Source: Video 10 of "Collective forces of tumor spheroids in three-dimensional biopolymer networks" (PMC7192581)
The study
The authors embed tumor cell spheroids and patient-derived tumor samples (tumoroids) in collagen gels with marker beads, track how the gel deforms, and use simulations of a contracting sphere in nonlinear collagen to convert deformation into contractile pressure.

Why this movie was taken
The method assumes a spherical sample, but tumoroids are often irregular, so pressure was computed separately by direction. Right: brightfield time-lapse of the equatorial plane of one human Luminal B breast cancer tumoroid (dark body) in 1.2 mg/ml collagen with 4 µm silica beads, no stain; 4x objective. Red line: initial outline. Arrows: accumulated matrix deformations from particle image velocimetry. Left, synchronized: polar plot, one point per 5° segment; distance from the centre is pressure, with dashed circles at 10, 25 and 50 Pa. Point colour appears to follow pressure; neither it nor arrow colour is explained. The printed coefficient of variation describes variation between directions. Tumoroids were imaged every 10 min; clock 0:00:00 to 23:40:00 (h:min:s). No scale bar.

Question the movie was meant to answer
How does the inferred contractile pressure depend on direction around a non-spherical tumoroid, and how does it behave over time?

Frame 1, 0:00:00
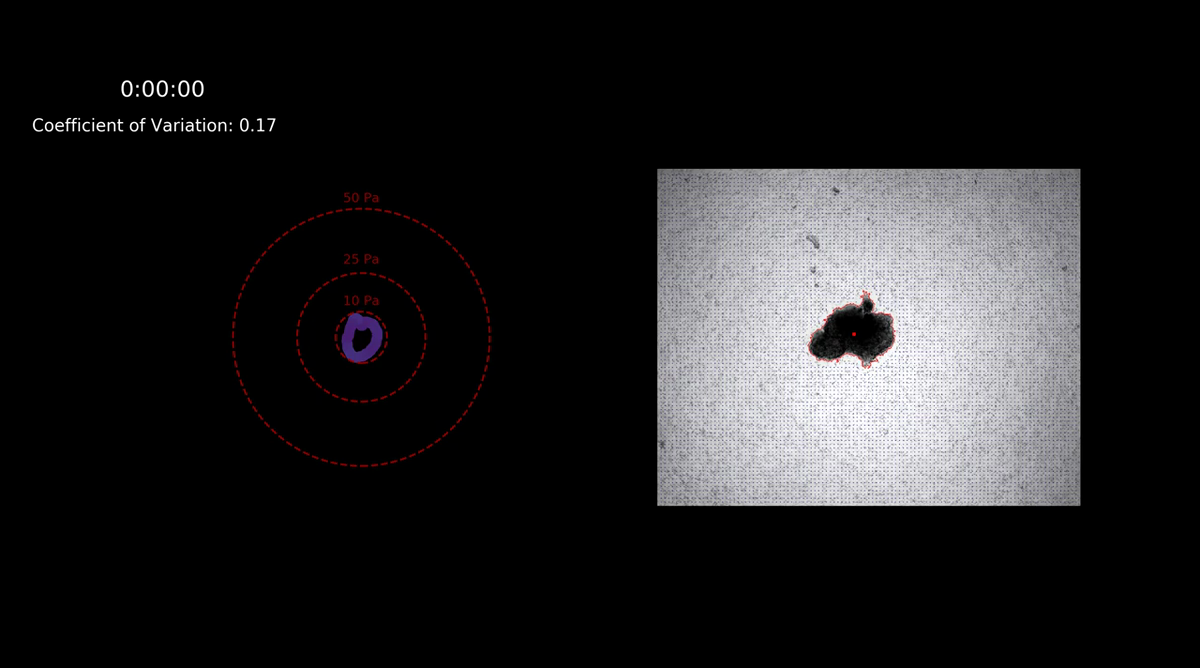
This cluster of human Luminal B breast cancer cells, perhaps with some stromal cells carried over from the tumour, is embedded in a soft collagen network. In such tissue, cell-cell adhesions hold the cells together, while actomyosin generates tension that integrins pass to collagen fibres. Collagen stiffens when stretched and buckles when compressed, so collective pulling can reach far into the gel. The beads only report how the matrix moves; the pressure is inferred by matching that movement to a model of a contracting sphere.

This tumoroid is no sphere. A dense main mass carries a broad side lobe and small buds, so its surface cells face the collagen with differing curvature and possibly differing density or contractility. The experiment asks whether that makes its pull uneven.

At the start, the tumoroid has barely loaded its matrix: the deformation arrows are little more than dots, and inferred pressure stays below 10 Pa in every direction, roughly 5 to 8 Pa. Because deformation accumulates from the start, these values probably reflect the earliest pulling or the measurement floor. The slight asymmetry (coefficient of variation 0.17) therefore cannot yet be read as a real directional preference.

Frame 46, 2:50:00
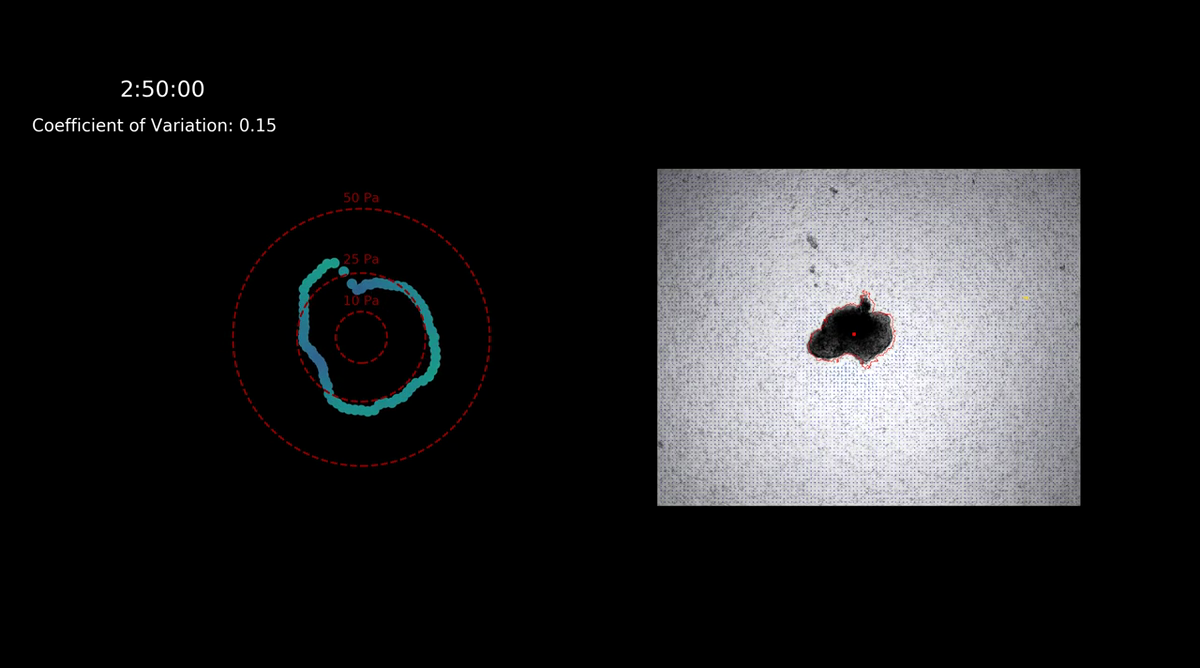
The tumoroid now pulls on its collagen in every direction and steadily loads it. Inferred pressure climbs quickest in the first 50 minutes, to about 14–21 Pa, then more slowly to roughly 19–31 Pa. Beads shift toward the body, and its edge opposite the side lobe draws slightly inside the initial outline, while the lobe end edges a little outward, so the tissue's projected area hardly changes. The loading is too fast to need growth; cells probably strengthen their integrin grip and actomyosin tension as stretched fibres stiffen. Slow creep of the gel could inflate the later rise.

The pull is shared but uneven. A sharp dip near the top bud and another toward the side lobe recur while other sectors rise past 25 Pa. This pattern only faintly resembles the starting profile but is largely set within the first 50 minutes, so it suggests real structure rather than the initial measurement floor. Fewer contractile cells could explain the dips, but so could local shape violating the sphere assumption. Overall variation stays modest, mostly 0.10–0.16 once loading begins, so most directions strengthen together.

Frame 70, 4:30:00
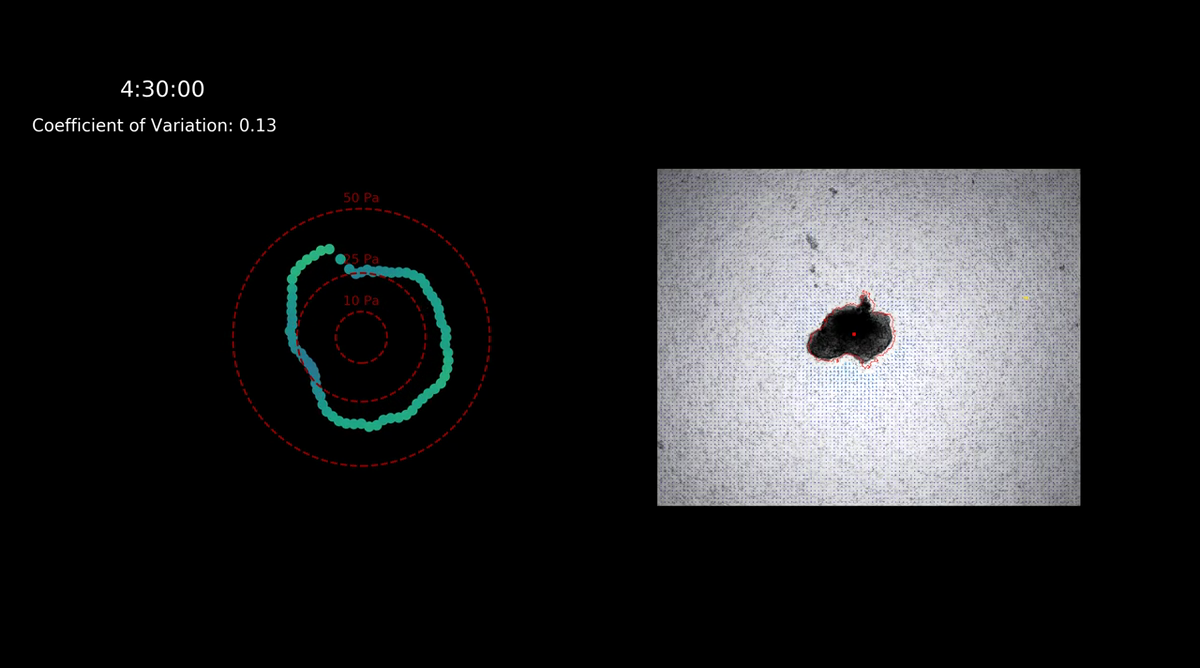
The tumoroid keeps tightening its grip on the collagen at a steady pace and in every direction. Inferred pressure rises from roughly 19–31 Pa to about 22–37 Pa in 100 minutes, while inward matrix displacement becomes plainer, especially beneath the concave underside. The body's outline barely changes, so the cells are mostly adding tension and strain in the gel rather than visibly compacting. Sustained actomyosin pulling on stiffening fibres probably drives this, though gel creep remains possible.

One weak sector is partly catching up. The dip by the top bud gains proportionally most, from about 19 to 25 Pa, leaving the side-lobe flank clearly weakest at about 22–23, and variation eases from 0.15 to 0.13. Beside the bud, pressure still falls by roughly 9 Pa within about 10°. Because connected collagen should spread force between neighbouring sectors, so sharp a step hints at local geometry or bead tracking rather than a sudden change in contractility.

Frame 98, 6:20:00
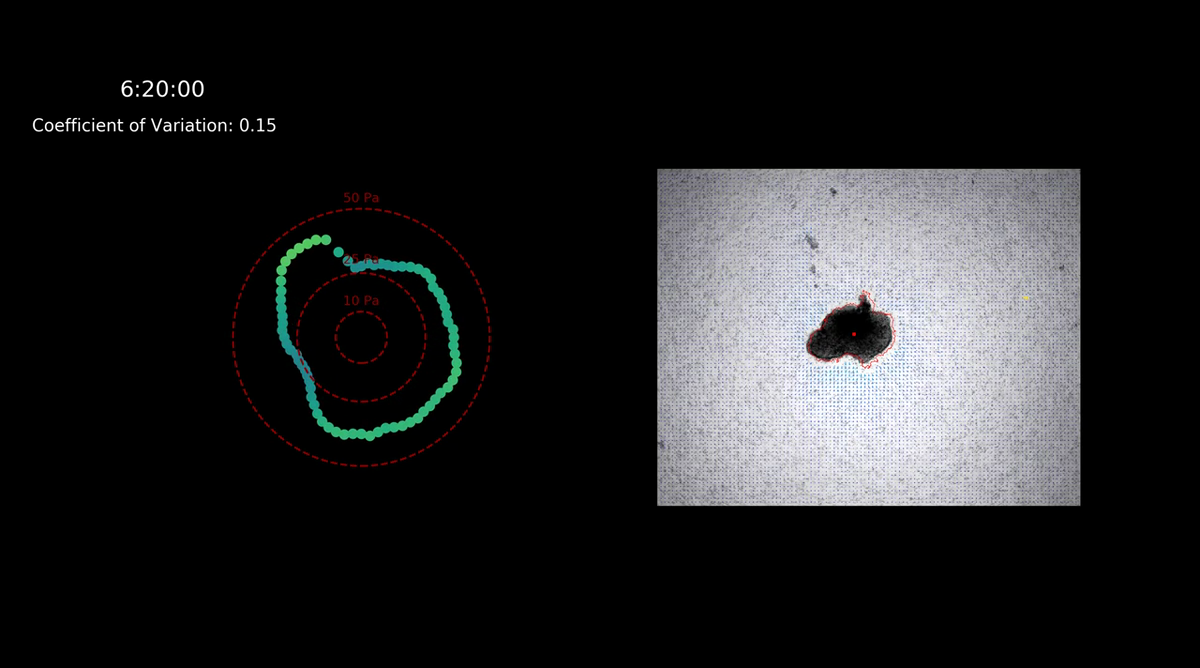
The tumoroid is still adding tension in most directions, but its gain is slowing. Its strongest sectors, on the upper side between the bud and side lobe, rise from about 37 to 42 Pa, and the lower side opposite the lobe from about 35 to 38–39. The side-lobe flank gains in proportion, from 22–23 to about 25, whereas the bud dip gains least and reaches about 27. The catching-up I described beside the bud has therefore not continued.

Most of this increase comes before 5:40; afterward many sectors barely move. Actomyosin pull may be nearing balance with the stiffened collagen, although 40 minutes is too short to call a plateau.

Inward matrix displacement strengthens beneath the concave underside while the body does not shrink: the lobe end edges past its initial outline as the opposite edge stays drawn in, perhaps because the tissue is yielding slightly toward the lobe. Printed variation jumps from 0.12 to 0.15 at 5:50, but the spread of the plotted points holds near 0.13; coarse rounding of mean and standard deviation would explain the jump, so I would not read it as sudden polarization. The stable dips favour persistent local structure or geometry.

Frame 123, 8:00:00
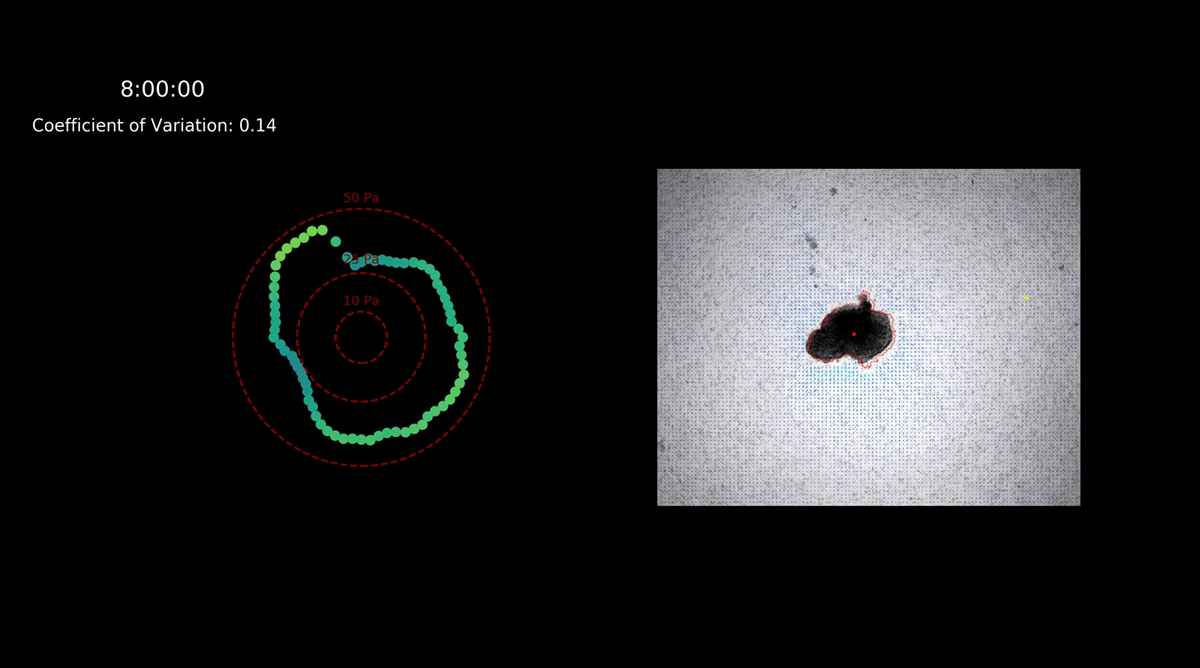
The tumoroid goes on pulling harder on its collagen, only more slowly, so the near-balance I suggested at 6:20 has not arrived. Its strongest sectors, between the bud and side lobe and on the side opposite the lobe, rise by 3–4 Pa to about 45 and 42 Pa. The bud dip and the direction of the lobe gain only 1–2 Pa, reaching about 28 and 27. Roughly half of the rise at the upper peak comes by 6:50; it then nearly levels until 7:40 and rises again, so cells may be making small further gains against stiffened fibres, with gel creep still possible.

The directional pattern grows roughly in proportion: variation holds at 0.14 while the drop beside the bud widens to about 16 Pa over 15°. A pattern scaled up by general tightening fits stable geometry, or a fixed distribution of contractile cells, better than newly polarized pulling. The body meanwhile begins to widen, its projected area about 5% above the start, as tissue along the lobe and underside moves past the initial outline while the opposite edge remains drawn in. Pulling the gel inward therefore does not mean compacting here. No cells visibly leave the body at this magnification.

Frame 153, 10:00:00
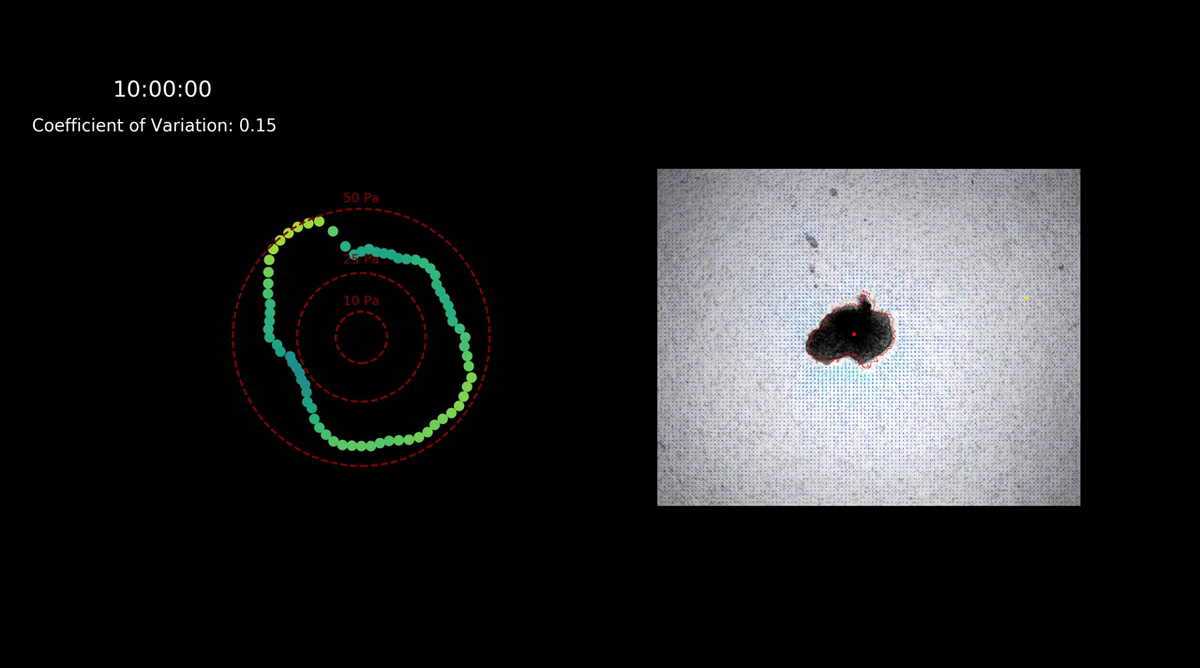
The tumoroid nearly holds its tension for an hour, then tightens again. Between 8:00 and 9:00 most sectors hover within about 1 Pa, although the side opposite the lobe is already gaining. Most of the rise at the upper peak comes after 9:20, taking it to about 49 Pa, almost at the 50 Pa circle, while the side opposite the lobe reaches about 46. Gel creep under a steady load should slow, so this late rise favours renewed actomyosin pulling or better grip on the fibres, though measurement drift could contribute.

The scaling I called roughly proportional at 8:00 now breaks down: the bud dip climbs from about 28 to 32 Pa, whereas the lobe flank gains only about 1 Pa, to 28. The weak flank may therefore contain fewer contractile cells, or the lobe's shape may bias its estimate.

The body keeps widening, to about 9% above its starting projected area, mostly along the lobe and concave underside, even as inward displacement spreads more clearly around it. Inward-moving gel around an expanding body is known from glioblastoma spheroids (PMC11069407); here, surface cells may be spreading along the fibres they reel in. Variation ends at 0.15, within its earlier range.

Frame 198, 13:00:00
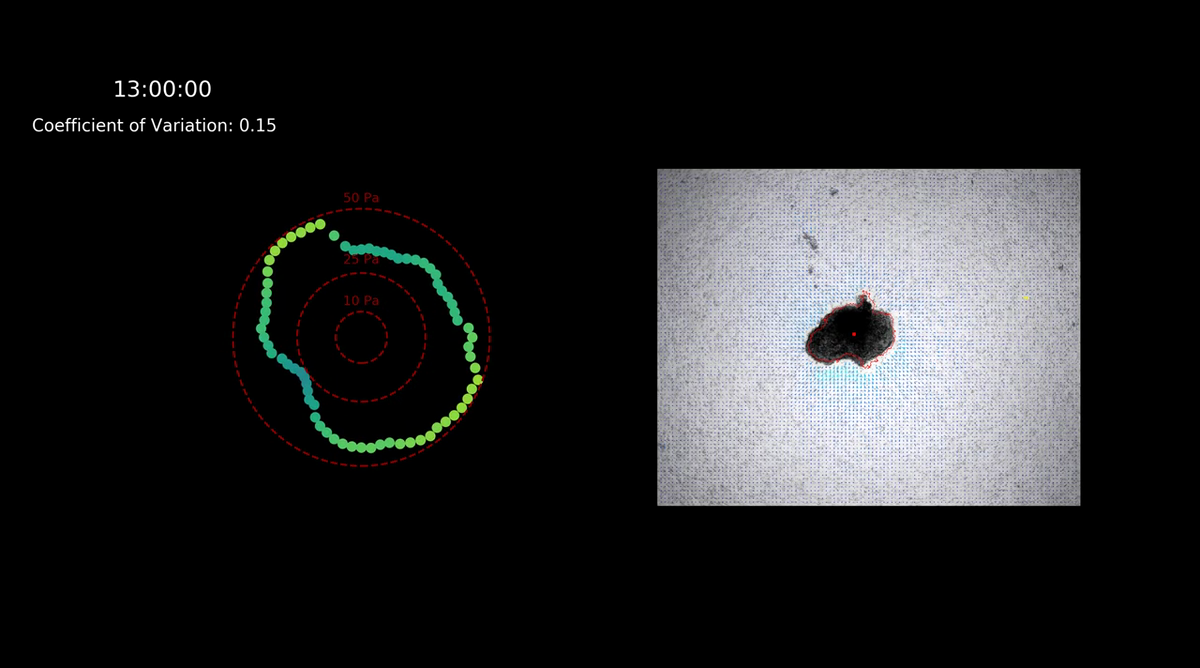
The tumoroid is approaching a balance with its collagen, and its pull is now shifting between directions more than rising everywhere. The side opposite the lobe gains about 2 Pa and reaches roughly 48 Pa. The upper peak climbs to about 50 Pa by 12:00, then slips to 47–48 Pa by 13:00, so the two strong sectors are now about equal; the upper flank away from the lobe is nearly flat. Continued creep under steady inward pull should not lower accumulated deformation, so this small fall suggests local recoil, perhaps because some cells relaxed or lost grip on fibres. Tracking drift could also produce it.

The weak sectors change shape too. The bud dip rises from about 32 to 34 Pa, mostly by 11:00, reducing the step beside it. The lobe-side dip narrows as its upper edge gains about 3 Pa, but its minimum stays near 27–28 Pa. Variation stays at 0.15, hiding this redistribution.

The body goes on expanding to about 14% above its starting area and grows rounder as the notch above the lobe and the hollow underside fill. The lobe side, where inferred pull is weakest, has moved outward further than the side opposite it, so spreading tissue may offset some inward displacement there.

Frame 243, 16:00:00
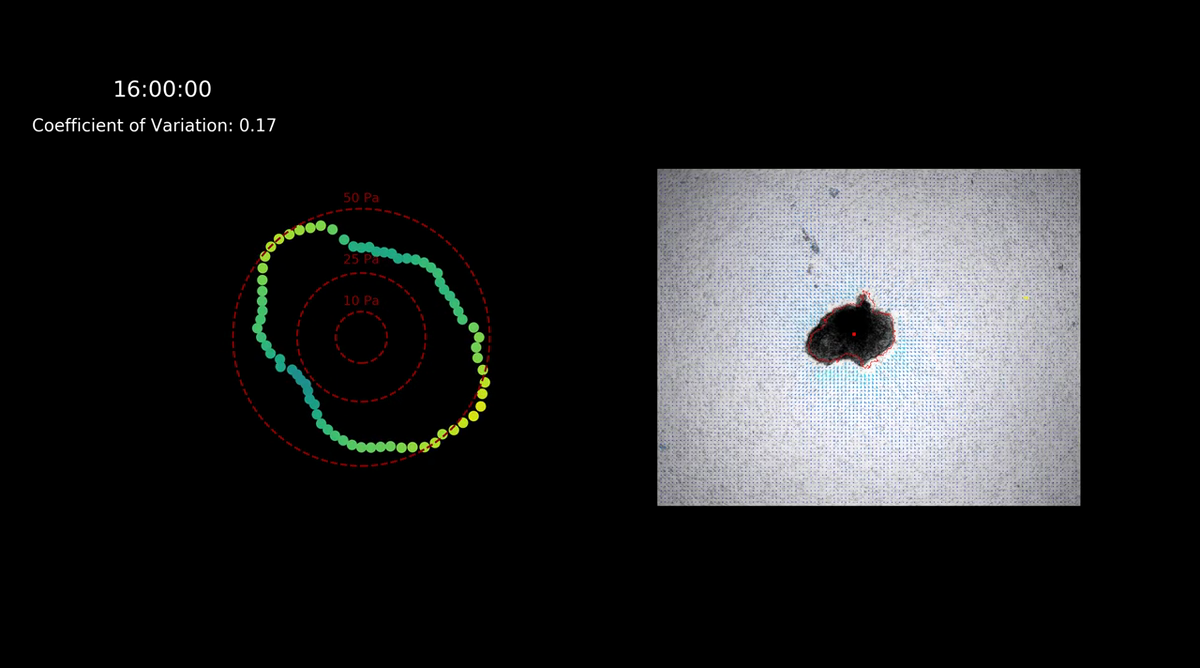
The tumoroid pulls harder again, but mainly along one oblique axis, so the balance I described at 13:00 was temporary. The upper peak first slips to about 46 Pa by 14:00, and most sectors then hold nearly steady until about 15:00. The lower side opposite the lobe then climbs from roughly 49 to 53 Pa, passing the 50 Pa circle, and the upper peak recovers to about 50 Pa. Inward displacement also grows more visible on the side opposite the lobe.

Such late, local gains fit renewed actomyosin tension, or better grip on already stretched fibres, more easily than gel creep, which should slow and spread broadly. Tracking drift remains possible.

The weak sectors share little of the rise: the bud dip stays near 34–35 Pa and the lobe-side dip near 28 Pa, while the latter's upper edge wavers and ends about 1 Pa higher. Variation prints 0.17 from 16:00; the plotted spread itself rises more gently, from about 0.15 to 0.16, mostly after 15:00. The body widens more slowly now, to about 16% above its starting area, and a paler patch begins to show inside the lobe, perhaps because the tissue there is thinning as it spreads.

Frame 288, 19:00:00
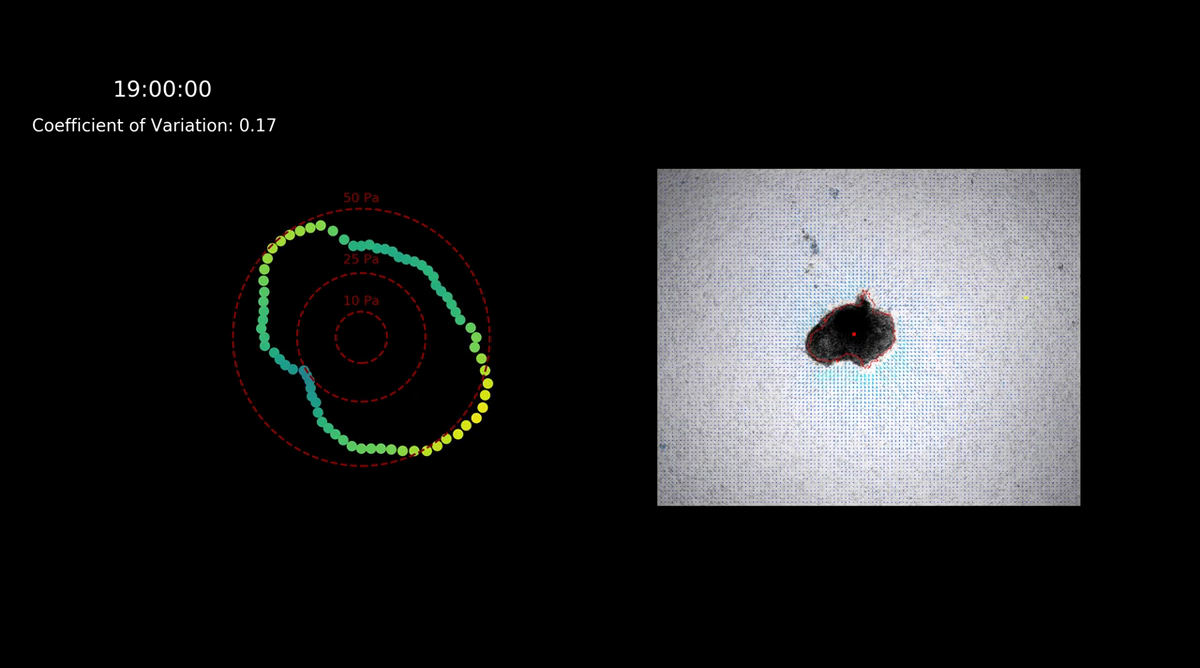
The tumoroid has largely stopped adding tension and now holds a plateau, its average pull near 41 Pa, while its directions grow slightly more unequal. The late climb seen by 16:00 slows: the lower side opposite the lobe gains only 1–2 Pa, to about 54–55, mostly by 18:00, while the upper peak wavers around 48–50 Pa and ends about 1 Pa lower. Actomyosin pull and the elastic resistance of the strained collagen are probably close to balance.

The weak side loosens slightly. The lobe-side minimum drifts from about 28 to 26 Pa, its upper edge loses 1–2 Pa, and the flank past the bud loses 1–2 Pa in places, whereas the bud dip itself stays near 35–36. Cells there may be relaxing or losing fibre grip, or the inward-moving gel may be shared differently between neighbouring directions, but losses this small could also be tracking noise.

The strongest sector now pulls about twice as hard as the weakest, and the spread between plotted directions widens from about 0.16 to 0.18, so the bias appears sustained rather than transient. The body still spreads, to about 19% above its starting area, and its lobe pales at the centre while the rim stays dark. Tension can thus level off while the tissue goes on changing shape.

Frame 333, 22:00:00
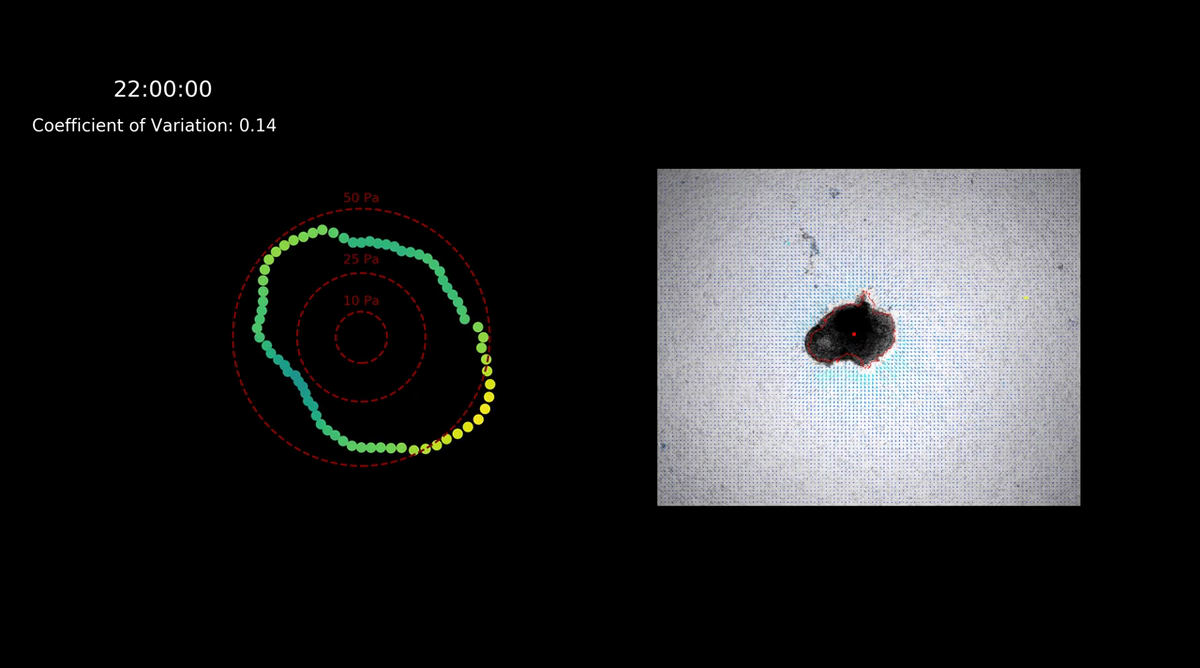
The tumoroid holds its overall tension but spreads it more evenly, so the balance I described at 19:00 is not frozen. The lobe-side minimum recovers from about 26 to 29–30 Pa, its notch smoothing by about 20:30. The upper flank away from the lobe gains roughly 3 Pa and the bud dip about 1, while the upper peak slips from about 48–49 to 46–47 Pa. The lower side opposite the lobe still leads, near 55 Pa.

Opposing shifts argue against uniform gel creep or a whole-field measurement drift. Cells near the lobe may be pulling harder or gripping fibres better as those at the upper peak relax, although strained collagen could also redistribute load between neighbours.

The slight weak-side loosening I noted at 19:00 was temporary, but the oblique axis persists. The spread between plotted directions eases gradually, from about 0.18 to 0.155; the printed value hides this, staying mostly at 0.17 through 21:50 and then showing 0.14, so there is no sudden evening. The body's expansion has now nearly stopped, its projected area holding about 19% above the start, though the lobe's centre continues to pale.

